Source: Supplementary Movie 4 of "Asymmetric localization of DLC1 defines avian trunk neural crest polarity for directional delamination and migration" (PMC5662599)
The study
The authors electroporate DNA into the neural tube of chick embryos, culture pieces of neural tube on fibronectin-coated dishes, and film the neural crest cells that come out. They test what DLC1, a protein that switches off the small GTPase RHOA, does in cell shape and movement.

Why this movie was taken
It is the control for companion movies of cells with altered DLC1 activity. The cell carries the GFP vector control, whose GFP is targeted to the nucleus (green), and Lifeact-mCherry, which labels the actin cytoskeleton (red). Green and red overlap appears yellow. Single panel, confocal time-lapse, 1 min between frames, 40 min in all; no clock is printed. The bar has no printed length; the matching figure panel gives 20 µm, but it is not certain that this applies to the movie. The position of the explant is not labelled.

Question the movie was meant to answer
Where and when does a control cell form protrusions, and how do they relate to any movement of the cell?

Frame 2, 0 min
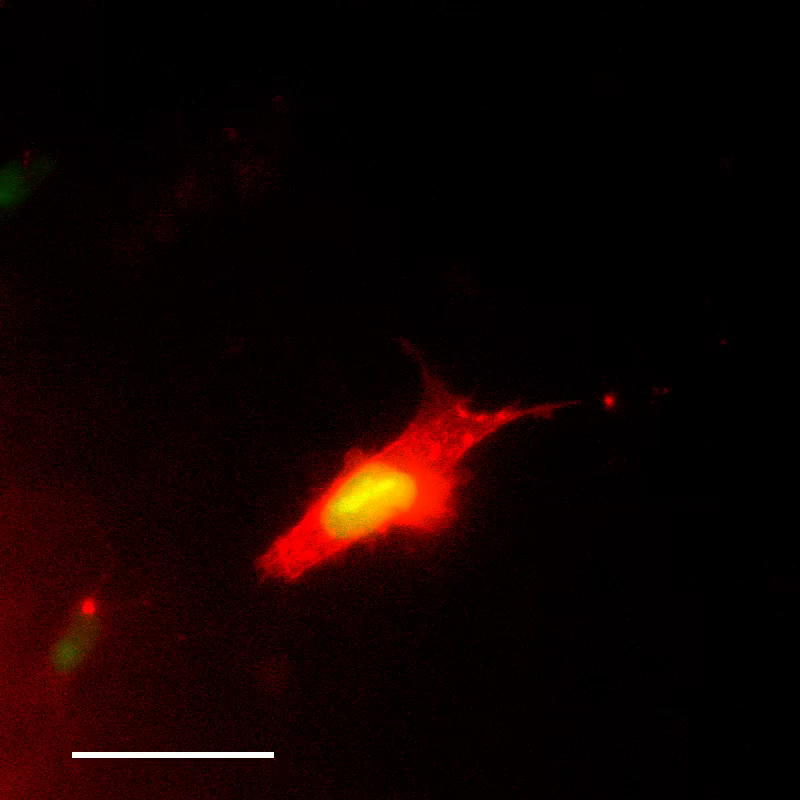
This is a trunk neural crest cell that has left the neural tube and now crawls on fibronectin. In migrating cells generally, RAC- and CDC42-driven actin polymerisation pushes out lamellipodia and filopodia, integrins anchor them to the matrix, and RHOA, through ROCK and myosin II, drives contraction that pulls up the rear, though in fibroblasts RHOA is also active at leading edges (PMC4766498). DLC1 stimulates RHOA to hydrolyse its GTP, so where it acts could help decide which end protrudes. This cell carries only the control vector and so should show protrusion with its own DLC1 activity.

The cell is already elongated, with its GFP-filled oval nucleus lying along the long axis. One end forks into two slender processes, the longer one studded with small Lifeact-rich foci at its base; the opposite end is blunt and finely ragged, and small bumps line the flanks. The strong Lifeact signal around the nucleus probably reflects cell thickness as well as actin. Two dimmer GFP-labelled nuclei lie well clear, the nearer about two nuclear lengths beyond the blunt end, so the cell has labelled neighbours but touches none of them; unlabelled cells would not show.

The shape is polarised, but one frame cannot assign front and rear: the forked processes could be exploratory protrusions or a tail still attached to the matrix. The diffuse signal beyond the blunt end, around the nearer neighbour, might be the explant or other cells out of focus, but that is a guess.

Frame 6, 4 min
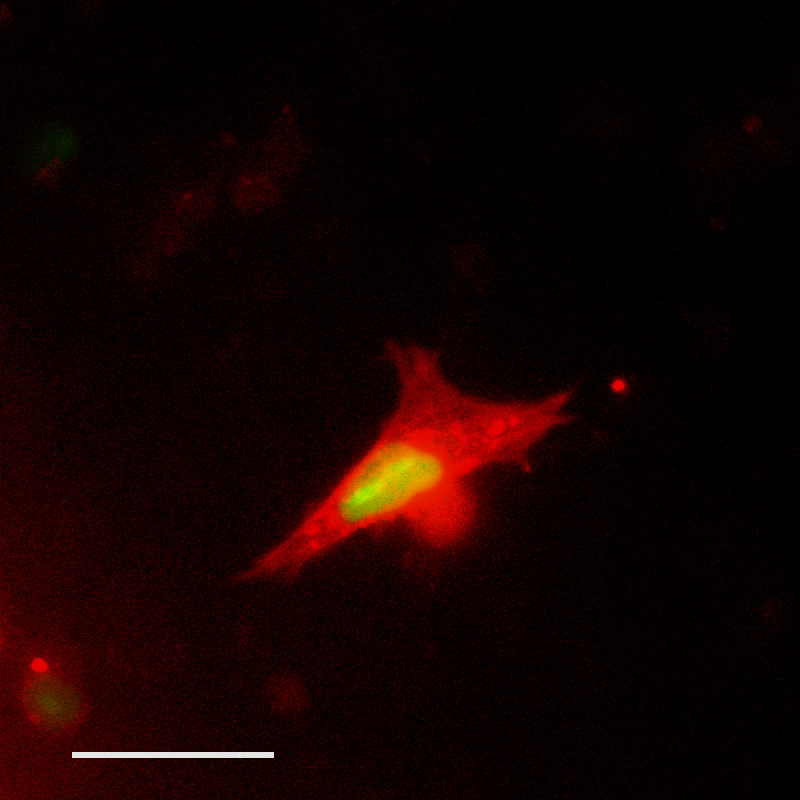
The cell is building its forked end into a probable leading edge: between 0 and 4 min the two slender processes widen into Lifeact-positive sheets, ending in several fine spikes. Their tips hardly advance, so the new area comes mainly from filling in sideways. That fits RAC-type branched actin spreading from filopodium-like processes, though neither GTPase is reported here. A small side process appears on the longer branch by 3 min and persists.

The nucleus shifts steadily toward this end, while the opposite end narrows from a blunt stub to a tapered tail whose tip stays in place or extends slightly. This favours the fork as front and suggests that the body is pulled forward against a rear still attached to fibronectin; net cell translocation is not yet shown.

Beside the nucleus, the flank shoulder rounds into a smooth bulge. It could be a bleb driven by cortical contraction, but its blurred outline also fits a thick, raised lobe.

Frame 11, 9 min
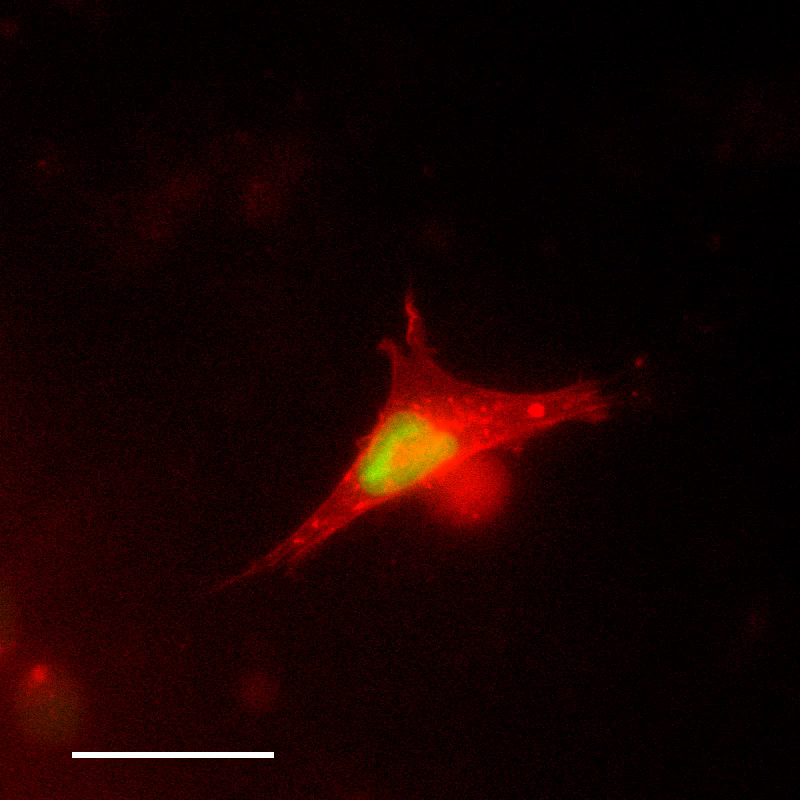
The cell extends the two branches of its front at different times while its nucleus keeps moving toward the fork. From 4 to 7 min the longer branch lengthens, gathers into a narrower strip with a brush of fine spikes, then stalls; its earlier side process is lost. The other branch mostly reshapes its short spikes until, between 8 and 9 min, it shoots out a thin, Lifeact-rich process more than half a nuclear length long. Such speed suits bundled, formin- or Ena/VASP-driven filopodial growth, although a pre-existing process swinging into focus is possible.

The nucleus becomes broader and more wedge-shaped as it nears the fork, while the tail thins and lengthens, with Lifeact streaks along it. Together with the concave edge between the branches, this suggests tension between adhesions at both ends: the body advances, but the rear has not released.

The flank bulge travels with the nucleus and persists throughout. That weakens the short-lived bleb reading and favours a raised lobe or an attached rounded body.

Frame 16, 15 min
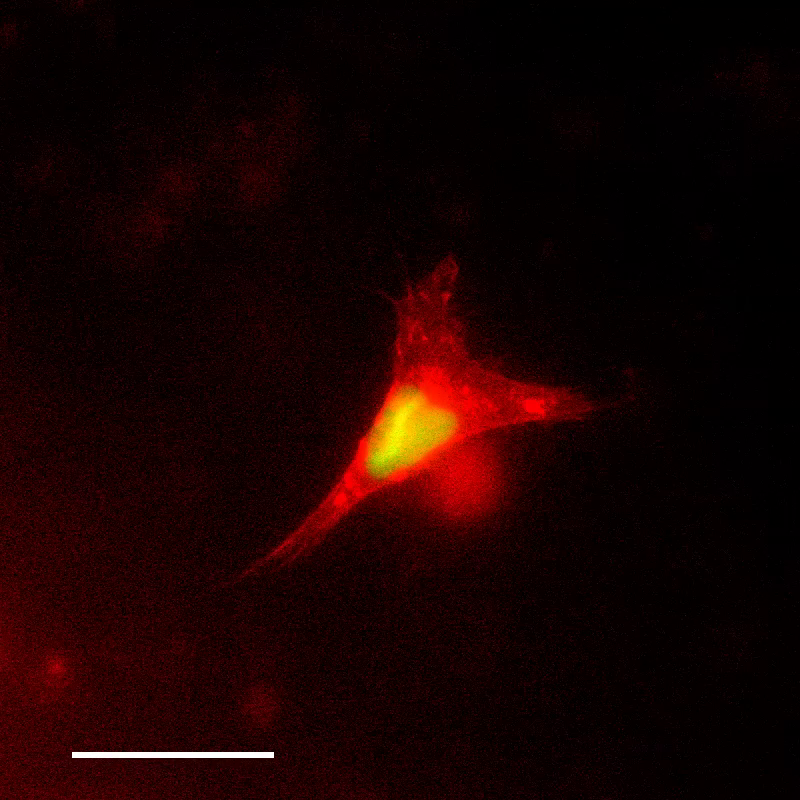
The cell is shifting its protrusive effort to the upper branch of the fork, turning the thin process that appeared at 9 min into a broad sheet. The process lengthens slightly until 11 min, becomes a two-pronged strip by 12–13 min, then fans out by 15 min into a spiky, irregular lamella rich in Lifeact. Its tip gains little ground after 11 min, so growth is again mainly sideways, probably through branched actin spreading from the first spikes.

The other branch narrows and draws back a little, leaving fine strands that look like retraction fibres. A side process sprouts from the concave edge between the branches at 12 min but is gone a minute later. Both suggest competition between protrusions, perhaps through limiting actin regulators or membrane tension.

The nucleus moves a short way toward the growing sheet. The tail becomes smoother, and its Lifeact foci gather closer to the nucleus, but its tip retreats only slightly. The rear is probably under tension and still largely attached. The flank bulge advances less than the nucleus, favouring an attached rounded body.

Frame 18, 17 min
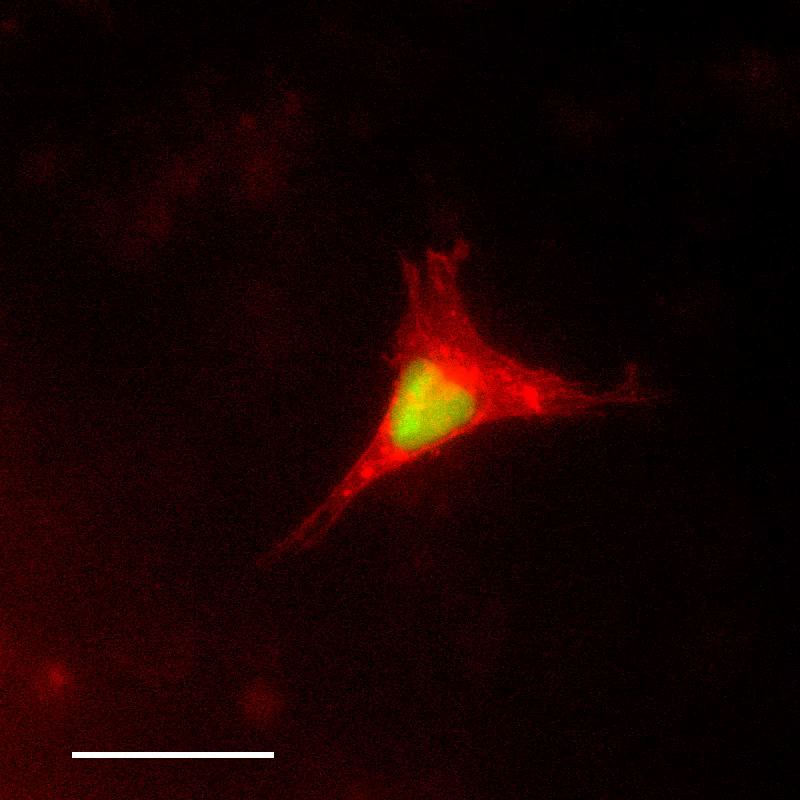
The cell now moves its whole body forward: its nucleus advances by about a third of its length toward the fork and becomes more compact, while the tail tip draws in by a similar distance. Rear adhesions are probably beginning to yield to actomyosin tension, perhaps RHOA-driven, although the tail's remaining fine strands suggest that release is partial.

At the front, the upper sheet splits into two prongs and gains little ground. The other branch, which had been drawing back, sends out thin Lifeact-positive strands again, so the shift of effort to the upper branch was not lasting. A bright Lifeact focus in this branch stays almost still as the nucleus approaches, as would an actin structure anchored to fibronectin.

The flank bulge stays behind as the nucleus advances, then vanishes between 16 and 17 min without a matching swelling of the cell. A loosely attached rounded body that detached is now likelier than a raised lobe, though a focus change could contribute.

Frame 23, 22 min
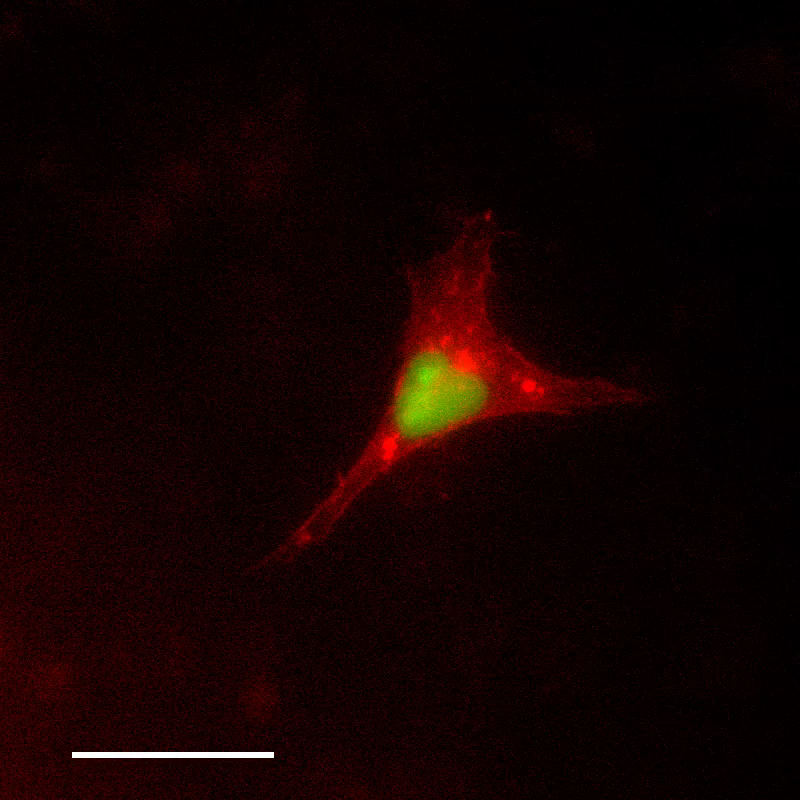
The cell again puts most of its protrusive effort into the upper sheet, while its body slows down. The sheet's tip pushes out quickly between 17 and 19 min, falls back at 20 min and recovers by 21 min. The sheet also broadens and partly fills the gap between its two prongs. This stepwise gain fits cycles of actin assembly and retraction, with each advance only partly secured, probably by new adhesions to fibronectin.

The other branch throws up a bright, curled ruffle at 18 min and smaller edge ruffles around 20 min, then shortens slightly, so its revival was short. Its bright Lifeact focus moves with the nucleus, by a similar distance and mostly between 17 and 18 min. This no longer fits firm anchorage to fibronectin and favours material carried with the cell body.

The nucleus advances by only about a sixth of its length. The tail tip pulls in and turns blunt at 19 min, then reaches out again by 20 min to about its 17 min position. The earlier rear withdrawal therefore did not lead to lasting release: the tail, too, can re-extend, although a thin strand returning to focus could contribute.

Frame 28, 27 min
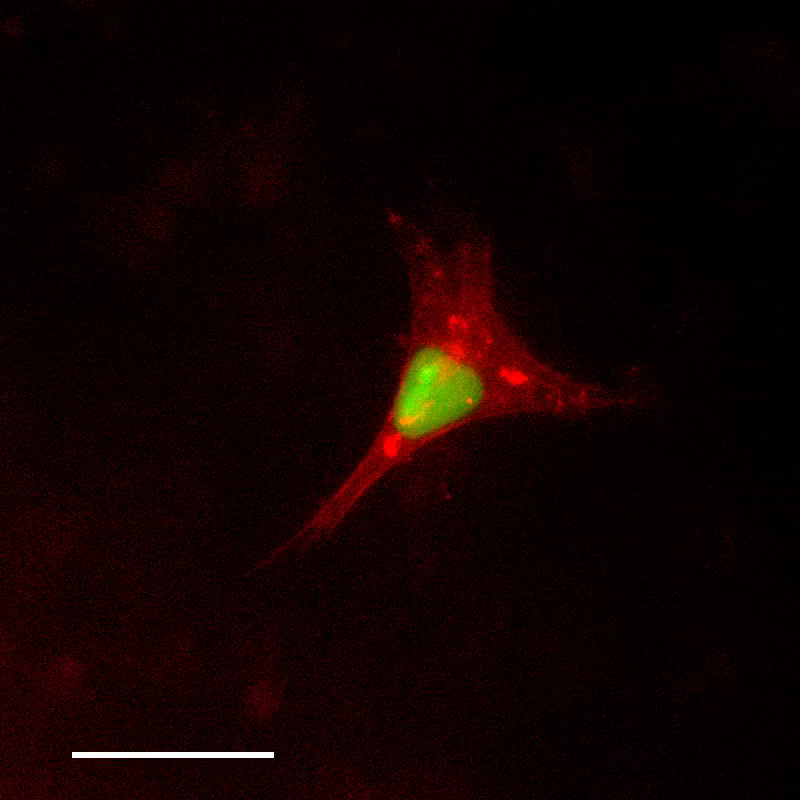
The cell keeps remodelling its front, but its body has stalled: the nucleus stays essentially in place. In the upper sheet, the corner away from the other branch pushes out between 22 and 24 min and draws level with the older prong, which then falls back slightly. By 27 min this corner has pushed out again as a bright-tipped point, yet it reaches no farther than the older prong did at 22 min. The front thus widens while its farthest reach stays the same, as if new actin assembly were offset by retraction. Curved Lifeact-rich folds at this corner at 24–25 min suggest ruffling, probably where new membrane failed to adhere firmly.

The concave edge beside the other branch swells into a small ruffling lobe at 23–24 min, then flattens by 25 min, another protrusion that is not stabilised. Small Lifeact-rich ruffles appear along the other branch at 27 min. That branch's bright Lifeact focus drifts slightly toward the now stationary nucleus after 24 min, a further sign that it is not fixed to fibronectin.

The tail tip turns blunt at 24 min, with a Lifeact-rich bar just behind it, and regains its thin strand by 25 min, repeating the 19–20 min cycle. The rear is still not released, and this probably helps hold the body back.

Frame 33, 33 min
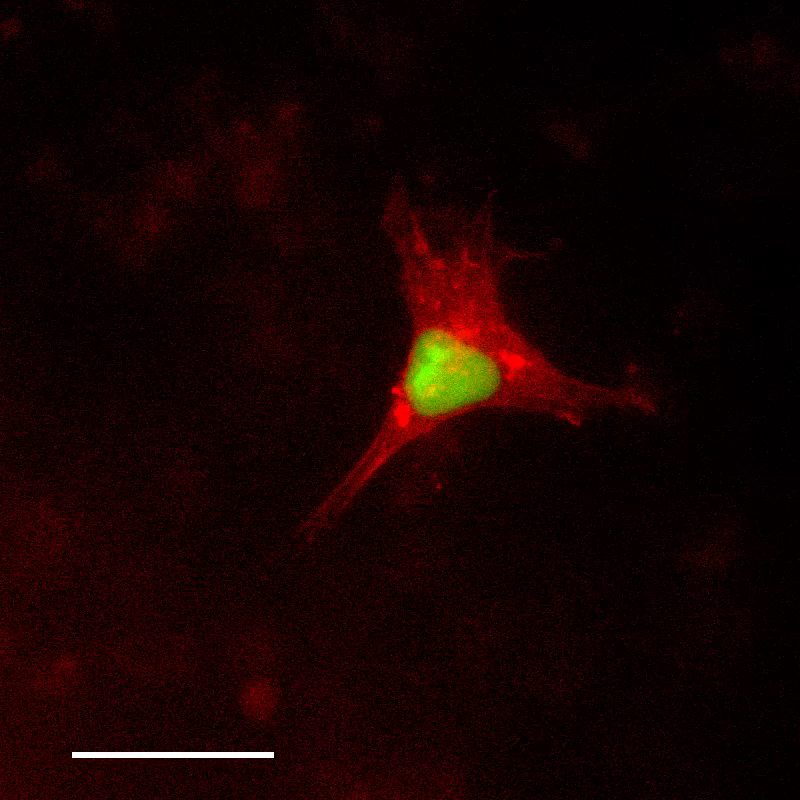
The cell moves its body forward again, ending the stall: the nucleus advances gradually by about a quarter of its length. The bright Lifeact focus in the other branch shifts the same general way, about three-quarters as far, and the Lifeact-rich cluster behind the nucleus also moves forward with it, as expected for material coupled to the cell body rather than to fibronectin.

The tail's thin end strand fades and draws in, mostly after 31 min, leaving a short, split tip. This probably reflects rear tension and partial release, but similar blunting reversed twice before, and focus could hide a remaining strand.

The upper sheet first ruffles at both corners around 28–29 min. Its outer prong then lengthens and by 33 min has fanned into a thin flap, while fine spikes and a slender side process appear at the other corner. Much of the nuclear advance precedes this final burst, so traction on existing front adhesions probably drew the body forward. The other branch gains no ground and forms only small edge ruffles.

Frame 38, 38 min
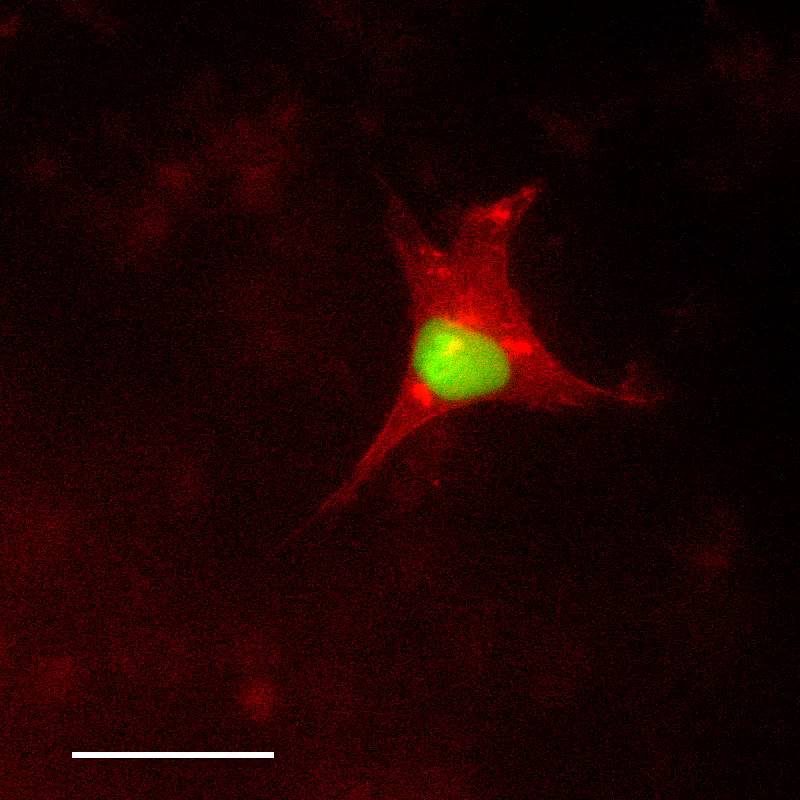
The cell moves its protrusive effort across the upper sheet, from the outer prong to the corner nearer the other branch. The outer prong sprouts side spikes at 34–35 min, then collapses by 38 min into a thin strand, probably a retraction fibre. At the nearer corner, the slender side process is lost after 34 min, while the spikes merge into a leaf-shaped strip at 34 min, shorten into a ruffle at 35 min, and become a looped, ruffling lobe at 36–37 min and then a pointed, Lifeact-rich lobe. A notch deepens between them, so the sheet is splitting rather than advancing as one front. The other branch narrows to a strand and gains no ground.

The nucleus advances by about a fifth of its length, and the Lifeact foci on both sides move with it, again as if coupled to the cell body.

The tail blunts at 34–35 min, then thins into a long, faint thread. The rear cytoplasm is probably drawn forward while its tip stays tethered, though re-extension or refocusing could contribute; release is still incomplete.

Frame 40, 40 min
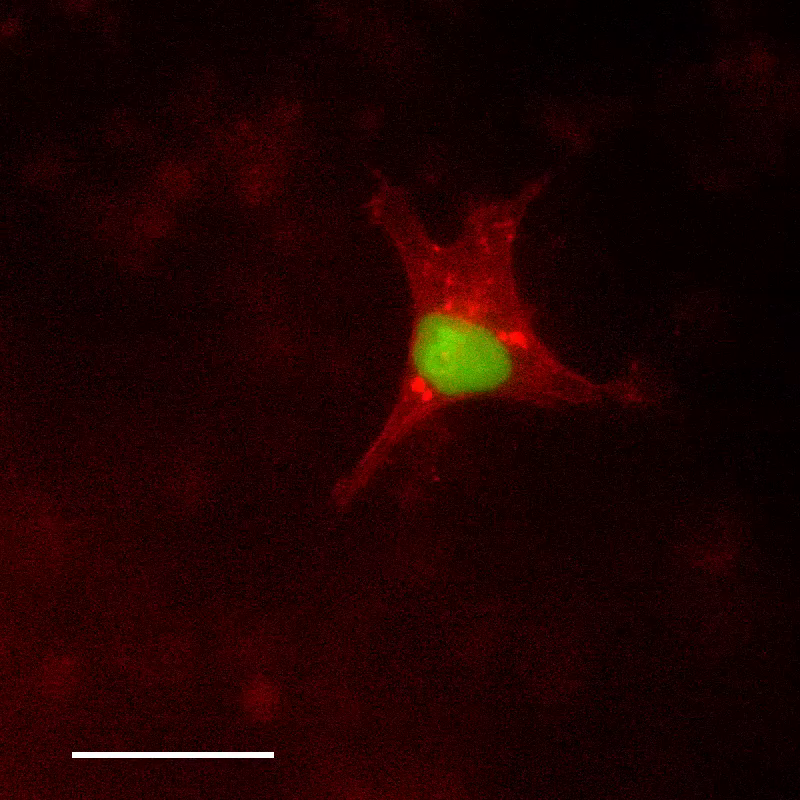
The cell turns its protrusive effort back to the outer prong while its tail draws in. The strand I called a probable retraction fibre regains Lifeact by 39 min and widens into a spiky, blunt lobe by 40 min, so the prong had not been abandoned; its remaining foothold probably guided new branched actin. The corner nearer the other branch loses its Lifeact-rich lobe by 39 min, then keeps a slim point with small foci or folds behind it. The other branch barely changes.

The tail's faint thread shortens, leaving a blunt end about a nuclear length closer to the body, which fits adhesion release under contraction. The nucleus advances only slightly, so this withdrawal does not produce an immediate surge. Earlier blunting reversed, and the movie ends too soon to show whether this lasts.

Overall, this control cell confined its major protrusions to the forked end and moved its body that way in steps, while individual protrusions came and went. DLC1 and RHOA activity were not imaged, so their role cannot be read from this cell alone.

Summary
Mesenchymal migration couples actin-driven protrusion and adhesion at the front to contraction and release at the rear. This control neural crest cell began elongated and forked (0 min), and its slender branches widened into Lifeact-rich sheets by 4 min. A thin process shot from one branch at 8–9 min and fanned out by 15 min. It became the dominant sheet, while the other branch ruffled and narrowed, its tip nearly fixed in the later frames. The sheet kept remodelling, and its outer prong and inner corner took turns growing until 40 min. The nucleus moved about 1.7 nuclear lengths toward the fork, roughly 17 µm if the bar is 20 µm. It surged at 15–17 min, as the tail drew in and a rounded flank body was lost, stalled at 22–27 min, and then resumed more slowly. The tail first stretched backward, then blunted and re-extended several times, and ended about one nuclear length ahead of its starting position. The rear probably releases its adhesions gradually, under tension.

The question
The movie answers this partly. The cell confined major protrusions to the forked end throughout; the exceptions were small flank bumps, a thin tail that sometimes re-extended, and a rounded flank body of uncertain origin, present until 16 min. Nuclear movement toward that end (0, 9, 22, 33 and 40 min) confirms it as the front. In time, protrusion and movement are only loosely linked. The body surged at 15–17 min while the upper sheet gained little ground but the tail withdrew, stalled at 22–27 min while the front kept ruffling, and moved mostly before the 33 min protrusion. Traction on established adhesions, together with rear release, probably matters more than each new burst, although tail withdrawal at 40 min brought no immediate surge. One cell, without adhesion, force or RHOA imaging, cannot show cause or what DLC1 contributes.

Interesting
First, small Lifeact-positive foci give way to a few bright clusters flanking the nucleus (9, 22 and 40 min), and from about 18 min these advance broadly with it. They could be perinuclear actin, or vesicles collecting the reporter, since some red fluorescent proteins can be cleaved from their partners and accumulate in lysosomes (PMC10085801). I am confident of the clusters, not their identity; phalloidin and LysoTracker would separate the two.

Second, the nucleus changes from an oval along the cell axis (0 min) to a wedge (22 min), then a broader oval lying partly across it (40 min). Pull from the three arms, transmitted through LINC complexes, could reshape and turn it. The shape change is clear but the cause is a guess; laser-cutting one arm or disrupting LINC would test it.

Third, the tail blunted and re-extended around 19–20, 24–25 and 34–38 min. Adhesions may yield and re-form as RHOA activity fluctuates. Confidence is moderate, because focus could mimic this. Z-stacks with paxillin and a RHOA biosensor would test it.

